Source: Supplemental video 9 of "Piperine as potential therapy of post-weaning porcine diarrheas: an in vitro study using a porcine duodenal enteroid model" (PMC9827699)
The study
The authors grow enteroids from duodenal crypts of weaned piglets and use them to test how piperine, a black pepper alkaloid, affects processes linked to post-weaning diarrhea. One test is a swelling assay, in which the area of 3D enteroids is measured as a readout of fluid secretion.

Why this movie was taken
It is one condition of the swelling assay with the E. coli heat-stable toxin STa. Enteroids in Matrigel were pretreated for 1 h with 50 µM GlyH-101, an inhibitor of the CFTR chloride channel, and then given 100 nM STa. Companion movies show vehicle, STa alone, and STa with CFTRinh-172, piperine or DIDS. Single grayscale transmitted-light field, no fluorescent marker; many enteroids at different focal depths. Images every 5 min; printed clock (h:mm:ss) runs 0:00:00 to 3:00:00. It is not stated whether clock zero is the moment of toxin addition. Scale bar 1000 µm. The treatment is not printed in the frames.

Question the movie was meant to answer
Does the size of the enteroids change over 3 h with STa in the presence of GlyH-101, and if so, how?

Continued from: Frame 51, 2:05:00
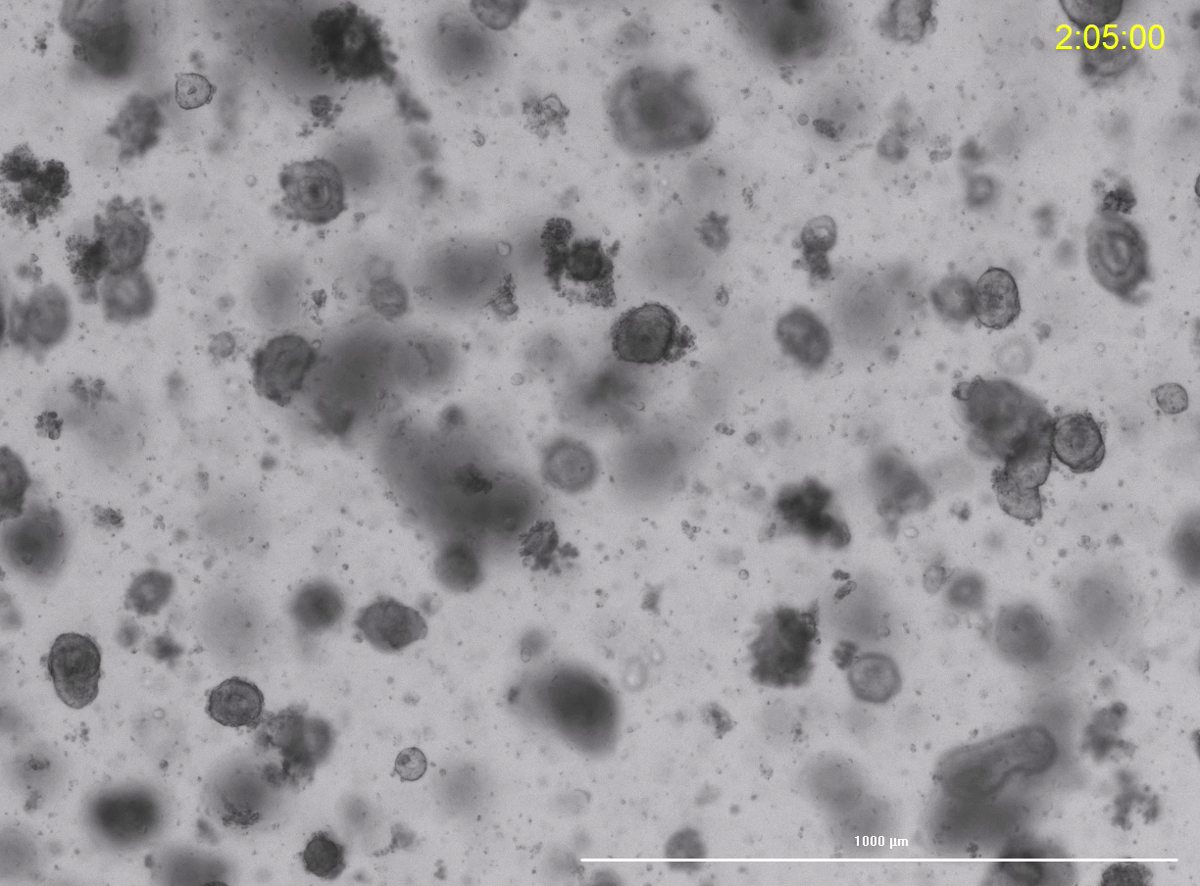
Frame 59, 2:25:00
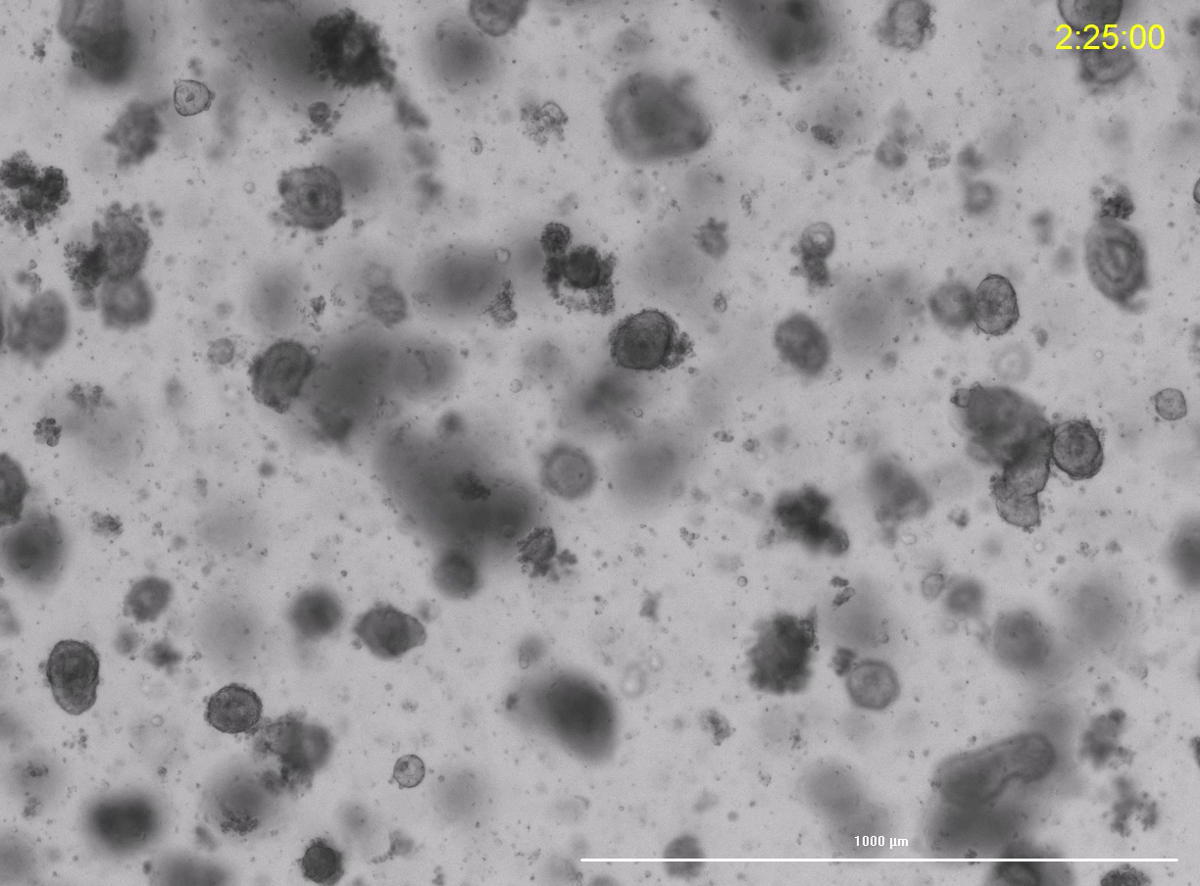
The epithelium adds no fluid by 2:25, and a few enteroids may be losing a little. The ring-shaped cyst, the rounded enteroid with shed cells on its flank and the cyst against the large cluster keep their diameters to within about a pixel or so, and the two-lobed sac keeps its waist. The enteroid beside the granular clump measures slightly narrower than at 2:05. The blurred body that shrank before 1:55 has not recovered.

Meanwhile most enteroids keep darkening, and the granular knob of the dark clump has become a rounded mass about 50-55 µm across, joined to the rest by a narrowing neck. Together these raise cell stress as a possibility. In other work GlyH-101 has affected mitochondrial function [PMC9849171]. Low ATP would slow the sodium pump that powers NKCC1, cutting secretion without a specific channel block. Nothing here reports ATP or cell death, and no in-focus sac has collapsed, so this remains a guess beside channel block.

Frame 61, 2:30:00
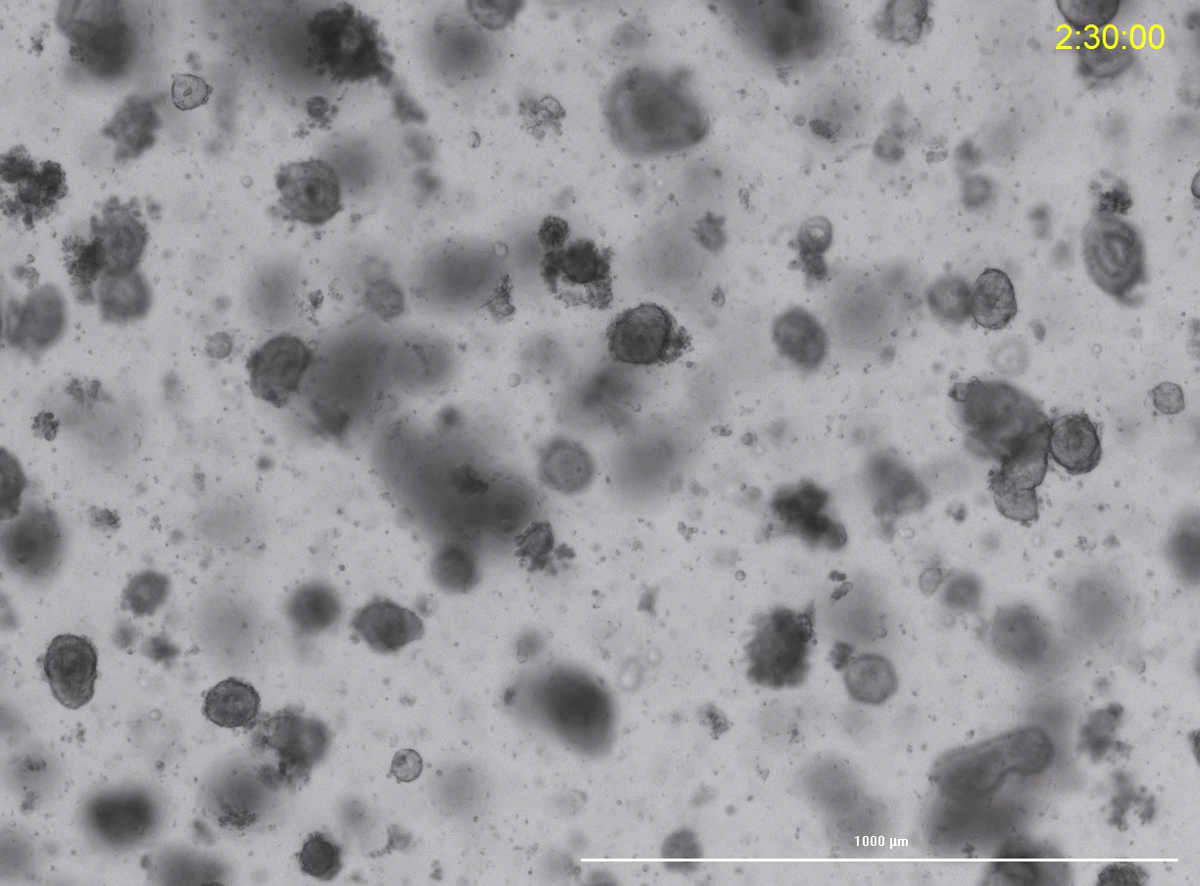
The epithelium adds no measurable fluid between 2:25 and 2:30. The ring-shaped cyst keeps its diameter and the dark speck inside its outline, the rounded enteroid keeps its contact with the shed cells, and the two-lobed sac keeps its waist. Enteroids and debris drift together by roughly 10 µm. The blurred body that shrank before 1:55 has not changed further, no other sac has collapsed, and the enteroids remain as dark as before or slightly darker.

Size reports net fluid, not every ion movement. In duodenum generally, apical exchangers also trade luminal chloride for bicarbonate. Such exchange could continue here while moving little net fluid, so a still sac need not be a silent epithelium. What appears absent is sustained net anion exit large enough to draw much water into the lumen. GlyH-101 restraining CFTR could explain that, but so could weakened cells, whose growing opacity needs its own explanation.

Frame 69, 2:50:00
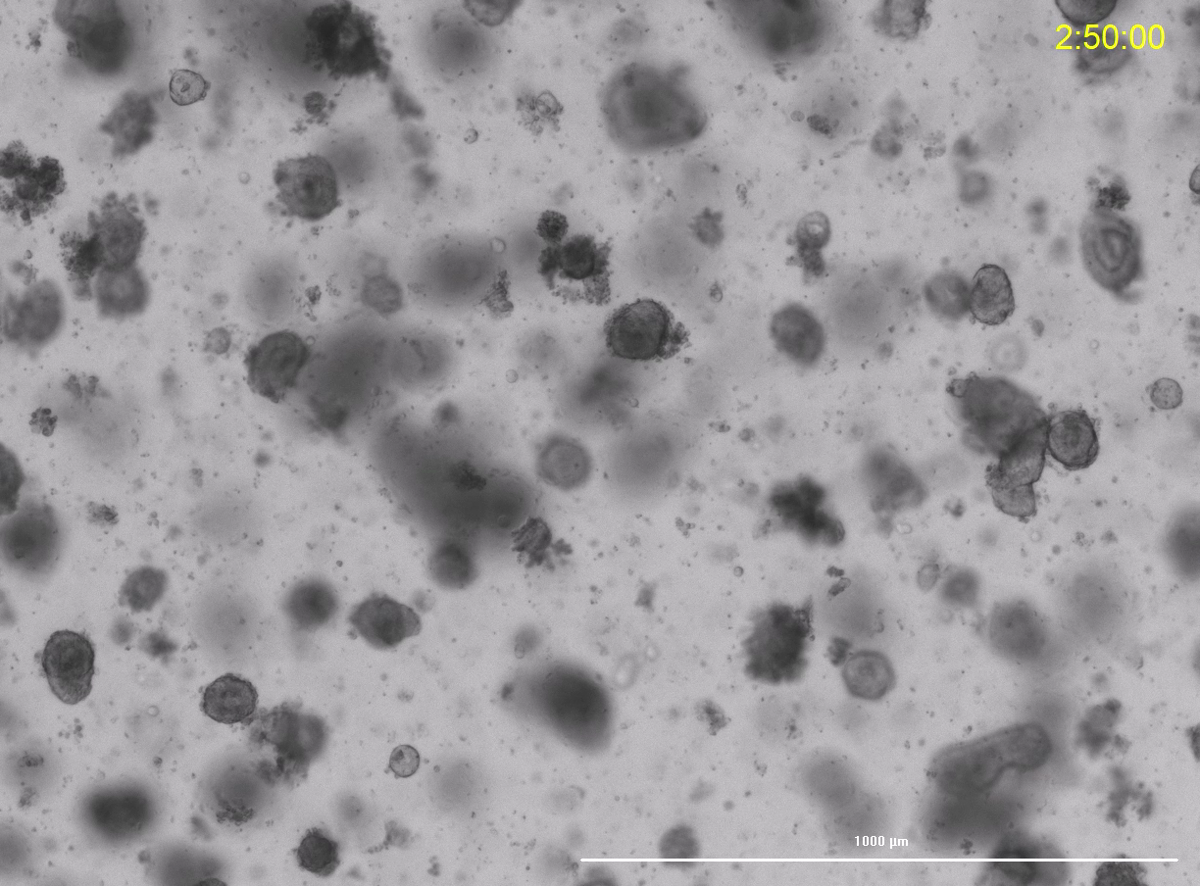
The epithelium adds no fluid by 2:50, and some enteroids are slightly smaller than at 2:30. The ring-shaped cyst stays within about a pixel (2 µm) of its diameter with the dark speck still inside its outline, the rounded enteroid keeps its contact with the shed cells, and the two-lobed sac keeps its waist. The ovoid enteroid has lost about 1 µm since 2:30, and the small clear one near the granular clump about as much. These losses are close to the measuring limit, but several enteroids share them, as expected if absorption or leak now slightly exceeds secretion.

The centres of many enteroids are again a little darker, and the rounded mass of the dark clump has almost separated from its core. The blurred body that shrank before 1:55 has stayed the same.

If STa was added well before clock zero, an early burst of secretion would not appear here. The waist of the two-lobed sac and the many dense, unfilled enteroids make strong prior filling unlikely.

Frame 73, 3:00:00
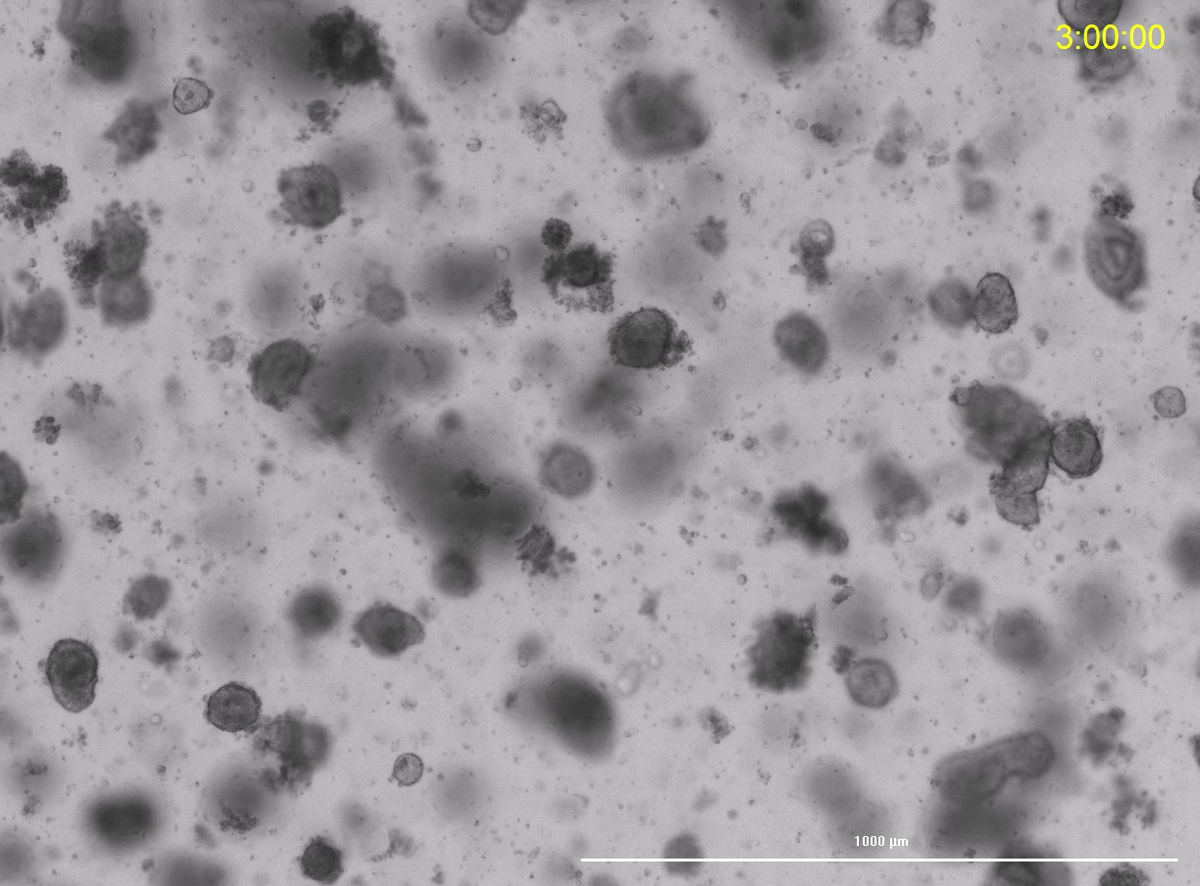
The epithelium ends the three-hour recording without strong net secretion. Over the last ten minutes the ring-shaped cyst keeps its diameter and dark speck, the rounded enteroid keeps its contact with the shed cells, and the two-lobed sac keeps its waist. Enteroids and debris shift together by roughly 15 µm, mostly in the last five minutes.

For the movie's question, enteroid size changes little. Sharp enteroids gained a few percent on average, the ovoid one about 6-8% in diameter by 1:25, then most levelled off or gave part of it back. An 85 µm cyst that gains under 4 µm in three hours averages less than 0.07 µL/cm²/h. GlyH-101 holding CFTR shut would produce such a low flux, and the companion with STa alone does end larger.

Nearly all enteroids also end darker than they began, which simple channel block does not predict. Reduced cell health or lumens filling with mucus or cells could contribute, and CFTR's role stays unproven.

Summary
Each enteroid is a sealed sac of pig duodenal epithelium. In such tissue generally, NKCC1 loads chloride, CFTR releases it apically, and sodium and water follow into the lumen. STa raises cGMP through guanylyl cyclase C, normally opening CFTR; GlyH-101 should block that exit. At 0:00 thin-walled cysts already hold fluid beside dense, thick-walled enteroids and dead-looking clumps. No trackable enteroid fills strongly. Most stay within a few percent of their starting diameter; an ovoid enteroid widens about 6-8% by 1:25 and then gives part back. The larger change is opacity: from about 0:35 to 1:00 onward, sharp and deep enteroids darken steadily, and by 3:00 the median light through sharp enteroids is about a fifth lower. Debris stays sharp, so focus does not explain it. A blurred body shrinks abruptly between 1:50 and 1:55, and a dark clump slowly sheds a rounded mass. Net secretion was weak, but the epithelium was not unchanged.

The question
With STa and GlyH-101, enteroids do not swell strongly over three hours. By outline, twelve tracked enteroids gained on average about 8-9% in area by 1:25-2:05 and kept about 5% at 3:00; matching their internal pattern gives smaller gains. The same outline measure at 3:00 gives about 5-6% with vehicle and 20% with STa alone, so GlyH-101 treatment ends near vehicle, with the difference from STa alone emerging late. STa can therefore act from outside in this assay. The cause is less clear. CFTRinh-172 did not prevent swelling with STa (about 50%), and GlyH-101 did not prevent it with forskolin (about 70%). CFTR block, another GlyH-101 action, reduced cell health or differences between wells could explain the small response. Each condition is one field, and out-of-focus enteroids could not be sized.

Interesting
1. Nearly all enteroids darken progressively, the two-lobed sac among the earliest, without matching growth. No comparable general darkening appears with vehicle, STa alone or forskolin plus GlyH-101. The change is colourless, and the last comparison argues against GlyH-101 pigment alone. Granular, stressed cells or lumens filling with mucus or shed cells are possible. Confidence high that it occurs, low for the cause. Test with live/dead, ATP and mucin dyes, and GlyH-101 alone.

2. The ovoid enteroid widens to about 1:25-1:50, then narrows slightly as it darkens. Weak secretion may have been overtaken by absorption, leak or failing cells. Confidence moderate for the size change, low for the cause. Test with a lumen-loaded dye and washout of GlyH-101.

3. From about 0:15 a granular knob grows out of one dark clump, rounds up to 50-55 µm and nearly or fully separates by 3:00. Dying cells may be expelled from a surviving core. Confidence high for the rearrangement, low for the cause. Test with caspase and membrane dyes.

4. The blurred body that shrank between 1:50 and 1:55 never recovered. A sac may have ruptured, or loose material moved. Confidence high that it changed, low for rupture. Test with volumetric imaging and a lumen dye.

